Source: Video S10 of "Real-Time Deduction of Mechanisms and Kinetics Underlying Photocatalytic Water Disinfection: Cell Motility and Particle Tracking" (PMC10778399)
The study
The authors expose E. coli in water to UV-A light and titanium dioxide nanowires, a photocatalyst that generates reactive oxygen species, and use microscopy to follow the bacteria and ask how they are affected.

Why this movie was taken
To look at flagella, which are too thin for ordinary optical microscopy. Strain HCB1737 (derived from AW405) carries a cysteine in its flagellin, so the filaments can be tagged with Atto 514 maleimide dye. Cells were treated for 1 h, then washed, labelled and resuspended in motility buffer. Imaging was by TIRF microscopy with a 60× objective. The paper identifies the bright ellipsoids as cell bodies. Single panel; the blue-green-white colouring appears to be a false-colour intensity scale, which is not explained. No frame interval or scale bar is given.

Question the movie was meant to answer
What is the condition of the flagellar filaments after the treatment?

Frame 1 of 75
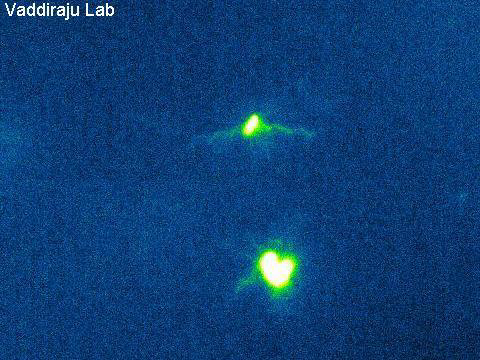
These E. coli cells still carry flagella after an hour of treatment. Atto 514 maleimide binds the cysteine engineered into flagellin, so the filaments themselves are visible. Each is a long helix of flagellin, joined through a flexible hook to a rotary motor in the envelope that is driven by protons flowing inward. In healthy E. coli, counterclockwise rotation gathers several filaments into a bundle that pushes the cell forward, and clockwise rotation of one or more motors loosens it and the cell tumbles. Reactive oxygen species from UV-A-lit titanium dioxide could break filaments, or damage the membrane and drain the proton gradient, leaving intact filaments without power. The movie can help separate these possibilities.

Here the upper cell extends faint filaments from opposite sides, several body lengths in total, so its flagella are not gathered into one trailing bundle. The lower, two-lobed body is probably two cells stuck together or one dividing, with only a short filament clearly visible; others may be broken, or lie beyond the thin TIRF layer. The bright bodies probably reflect dye bound to other thiols, perhaps including internal ones if envelopes leak. One frame cannot show whether any motor is turning.

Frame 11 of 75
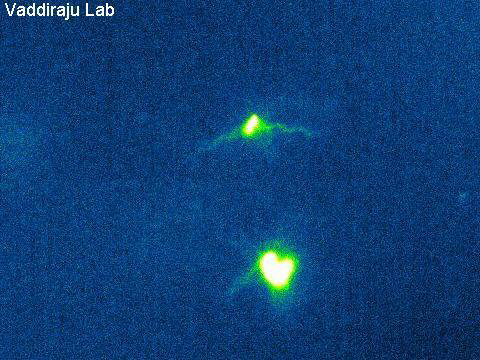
The flagella stay attached and flexible at their bases, but they are not moving either cell: both bodies hold their position and orientation while the filaments swing around them. On the upper cell, one filament swings from nearly level to a steeper slant, and the opposite one keeps its gentle waves, as expected of a flagellin helix. Those waves keep the same places along the filament from frame to frame, whereas a turning helix would make them travel outward or inward, so this filament is probably not rotating. A fainter, blurred projection beside the body is probably a third filament tilted out of the TIRF layer. The filaments never gather into a bundle.

The bodies are probably stuck to the glass, so their stillness alone does not show that the motors have failed. The swaying is probably thermal pivoting of unpowered filaments on flexible hooks. The lower cell's visible filament appears to reach farther at times, so its earlier shortness was probably partly tilt rather than breakage.

No filament visibly snaps. However, a very faint strand two to three body lengths long lies beyond the tip of the swinging filament with no body along it. It holds its place while that tip moves, so it is probably a separate filament, perhaps one already shed.

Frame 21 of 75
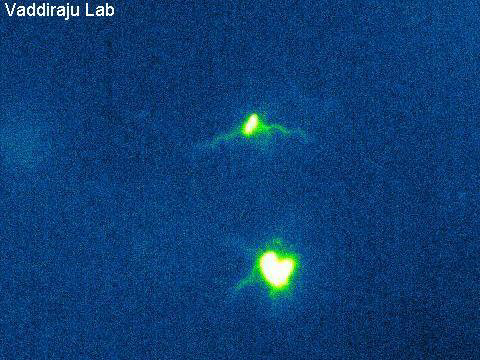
The filaments wander back and forth rather than driving in one direction, which fits passive bending better than powered rotation. On the upper cell, one filament steepens and then settles back toward level, while the opposite one dips on its own schedule, and the body between them stays still. Independent, reversing swings like these are what thermal jostling would probably do to filaments held by flexible hooks.

The dipping filament also keeps its waves, and their crests stay at the same distances from the body while the whole filament tilts. In healthy E. coli, filaments turn at roughly a hundred revolutions per second [PMC7522084], and rotating filaments look thick and fuzzy in ordinary exposures [PMC5430758]. Brief exposures could freeze a turning helix, but they would catch it at a different phase each time unless it turned a whole number of times per frame. Its motor is therefore probably stopped, not merely slow.

The two-lobed body also shows faint projections on other sides, so it probably carries more filaments than the one first noted. No filament visibly breaks, which leaves lost motor power possible but unproven, since there is no untreated cell for comparison.

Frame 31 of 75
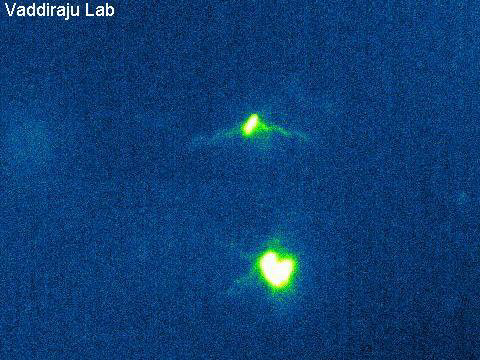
The filaments keep drifting without gathering, and the two-lobed body now offers a better test of this. It holds two filaments side by side: the lower one swings up toward its neighbour partway through the interval, then slants away again by the end, and the two never wind together. In healthy E. coli, neighbouring filaments turning counterclockwise are drawn into a bundle by the fluid they stir and by their own helical shape. Their brief approach and separation therefore suggest no sustained counterclockwise drive, although clockwise rotation, separate positions on the glass, or roots on two different cells could also keep them apart.

On the upper cell, one filament again settles toward level, while the opposite one holds nearly the same slope. Both keep about the same reach, so there is still no sign of progressive breakage. Passive bending of attached filaments remains the likelier reading, but it does not show whether the treatment stopped the motors.

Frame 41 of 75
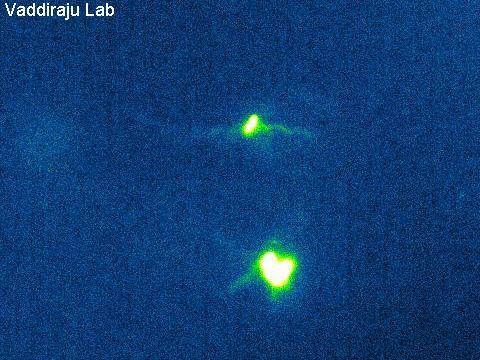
The flagellin helix seems to have kept its form through the treatment. On the upper cell, one filament rises from a slant toward level and shows distinct waves in several frames, spaced slightly more than a body length apart. In other work the normal E. coli helix repeats every 2.5 to 3 µm and the tighter curly form every 1.3 to 1.4 µm [PMC7522084]. If the body is about 2 µm long, the spacing here is closer to the normal form, so the flagellin subunits probably still pack in their usual arrangement, although without a scale bar this is only a rough estimate. The waves keep their places as the filament rises, which again fits a motor that is not turning.

The opposite filament stays slanted, then swings up to nearly level by the end, its outer part dim but still traceable. It probably tilted partly out of the TIRF layer rather than losing length. On the two-lobed body, the lower filament sharpens while its neighbour stays faint and apart. Both bodies remain fixed, so the filaments appear structurally sound but still produce no visible propulsion or bundling.

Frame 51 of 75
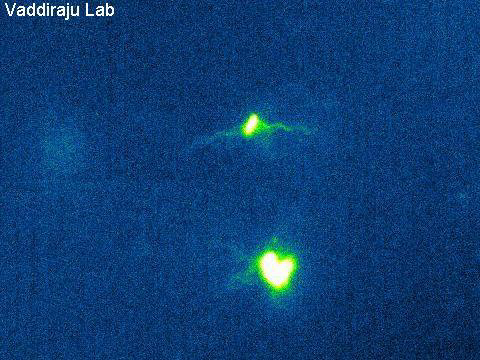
The upper cell's flagellum regains its full visible reach, which supports the earlier reading that it had tilted away rather than broken. It stays near level and dim for most of the interval, then slants again and can be traced nearly three body lengths from the cell. The opposite filament droops, keeping clear waves, and returns toward level by the end. This is the same independent, reversing motion, so passive bending still fits best. The two-lobed body's filaments trade clarity without bundling.

A diffuse glow beyond the upper cell drifts by less than a body length, tightening and brightening. It is probably an unattached cell or clump nearing the focal plane. It has moved the same way since the start, about half a body length every ten frames, so slow flow probably carries it more than diffusion does. Drift there beside two fixed bodies strengthens the idea that those bodies are stuck to the glass. Seeing something so blurred suggests that light reaches deeper than a thin TIRF layer, so the earlier filament fading may be partly defocus.

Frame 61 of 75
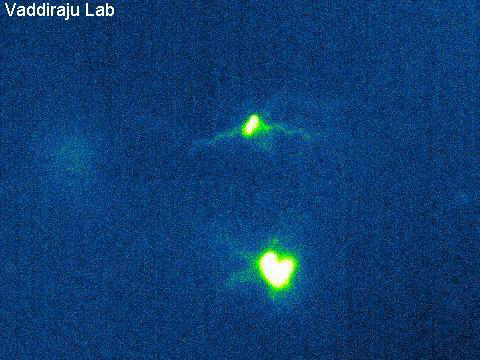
The upper cell's flagella still pivot about their roots without driving it. One lifts slightly toward level and then slants more steeply, keeping its reach, while the other starts near level with visible waves, droops, and partly recovers. Other work shows that flagellin filaments are rigid while a relaxed hook bends easily [PMC9133114], so what I called passive bending is probably mostly whole helices swinging at the hook. The waves on both filaments still hold their places along the filament, so neither helix is rolling even slowly as it swings. Because the filaments swing, they are not glued down along their length; something nearer the root, probably a stalled motor or local contact with the glass, keeps them from turning.

A very faint arc beyond this cell, present since the start, keeps changing shape and may be another filament out of focus. The two-lobed body's neighbouring filaments remain splayed and still do not bundle.

The diffuse glow drifts less than a body length toward the upper cell but stays blurred, weakening the earlier idea that it was approaching focus. A second haze is slowly brightening on the far side of that cell, probably other unattached labelled material. No filament visibly detaches or shortens.

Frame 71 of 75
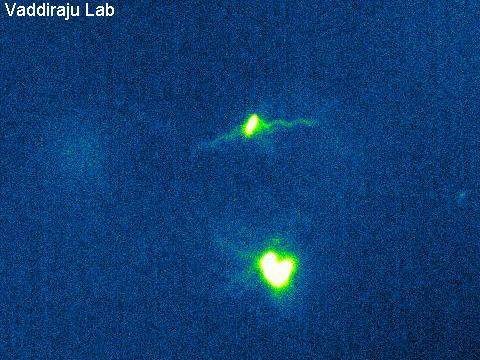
The upper cell's flagellum again swings at its root while its helix keeps its form: the drooping filament rises to near level, dips slightly, then ends level with clear waves still spaced about a body length apart. In healthy E. coli, clockwise torque often switches filaments into tighter semicoiled or curly helices. No such switch is visible here, which weakens my earlier alternative that clockwise rotation keeps the filaments apart. The waves also stay where they were along the filament, which suits a helix that is not turning in either direction.

The opposite filament slants a little more steeply and keeps nearly its full reach. On the two-lobed body, the lower filament fades and lifts toward its neighbour, then drops away again. This is a closer approach than the earlier one, yet the two still never wind together, and the fading is probably tilt or defocus.

The haze beyond the upper cell keeps brightening without resolving into a body, probably as more unattached material passes above the focal plane. Neither cell is seen shedding a filament.

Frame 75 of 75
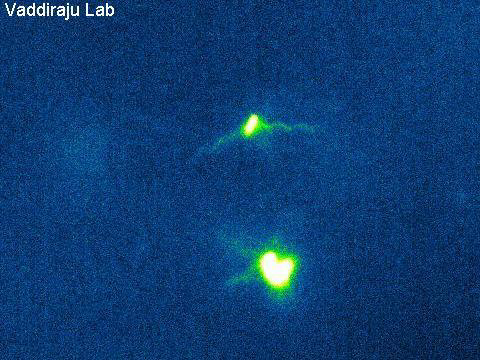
The flagella end the movie attached, helical and unbundled. The upper cell's two filaments slant a little further down at their roots, one still showing waves in the places they have held from the start, while the body stays fixed. On the two-lobed body, the lower filament sharpens again beside its splayed neighbour, supporting the idea that its earlier fading was tilt or defocus rather than breakage.

The upper cell's filaments span nearly three body lengths, within the usual E. coli range if the body is about 2 µm long, so severe shortening is unlikely there. However, the cells were washed and labelled after treatment, so filaments lost earlier could have been discarded unseen. The faint strand with no body, still in place beyond the upper cell, could be one that was lost, though treatment, washing and a cell out of view are equally possible origins.

The two clear helices swing but never turn, so their motors are probably stopped. Failure through a drained proton gradient is plausible, but adhesion or handling could also stop rotation, and strong blue-green light has been used to stop rotating labelled filaments in other work [PMC5430758]. Untreated labelled cells imaged the same way would be needed to tell.

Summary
E. coli swims by turning helical flagellin filaments with proton-driven motors; counterclockwise rotation bundles them and pushes the cell. Here the filaments outlast an hour of treatment, but no swimming, bundling or rotation is seen. The frame interval is unknown, so times are frame numbers.

At frame 1 the upper cell extends filaments from opposite sides, and the two-lobed body, probably two cells or one dividing, clearly shows one short filament. Throughout, the upper cell's filaments swing independently and reverse, while both bodies stay fixed, probably stuck to the glass. The waves on both filaments keep the same places along them from frame 1 to 75, to within about an eighth of a turn. Neighbouring filaments on the two-lobed body approach and separate without winding together, near frame 29 and more closely near frame 65. One upper filament dims near level from about frame 41, then regains its reach by frames 51–61, so it probably tilted or defocused rather than broke. Thermal swinging at flexible hooks probably explains the motion; rotation could hide only if both motors turned a whole number of times per frame.

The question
The movie answers this partly. The surviving filaments look attached, long and helical: the upper cell's reach nearly three body lengths, with waves visible in most frames. None visibly snaps, detaches or progressively shortens, and faded filaments return (frames 41 to 61). Severe breakage is therefore unlikely on this cell. The two-lobed body is less clear, because its filaments are faint and often out of focus.

A faint strand with no body lies beyond the upper cell from the first frames and may be a filament lost earlier. The movie cannot show when or why, nor what washing removed. The filaments are probably not turning, but with no untreated control and few cells, the treatment cannot be named as the cause.

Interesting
First, filaments look intact yet do not turn. They swing at the root but never roll, so something near the motor or root probably holds them. Photocatalysis may drain the proton gradient before it destroys flagellin. Confidence is moderate that these two filaments are stopped and low for the cause, because adhesion, handling or light damage could also stop motors. Treated and untreated labelled cells compared at equal light dose, with a membrane-potential dye, would test this.

Second, the two-lobed body is much brighter than the upper cell. Overlapping cells could explain it, or a leakier envelope could expose internal thiols to maleimide. Confidence is low, because the signal appears saturated. Propidium iodide, a membrane stain and a strain lacking the flagellin cysteine would separate these.

Third, the resolved filaments keep waves slightly more than a body length apart, with no visible switch to tighter curly forms. In other work the normal helix repeats every 2.5 to 3 µm and the curly one every 1.3 to 1.4 µm [PMC7522084]. Flagellin packing probably survived, and strong clockwise torque seems unlikely on those filaments. Confidence is moderate for helix form, since there is no scale bar. Calibrated pitch measurements and electron microscopy would test it.

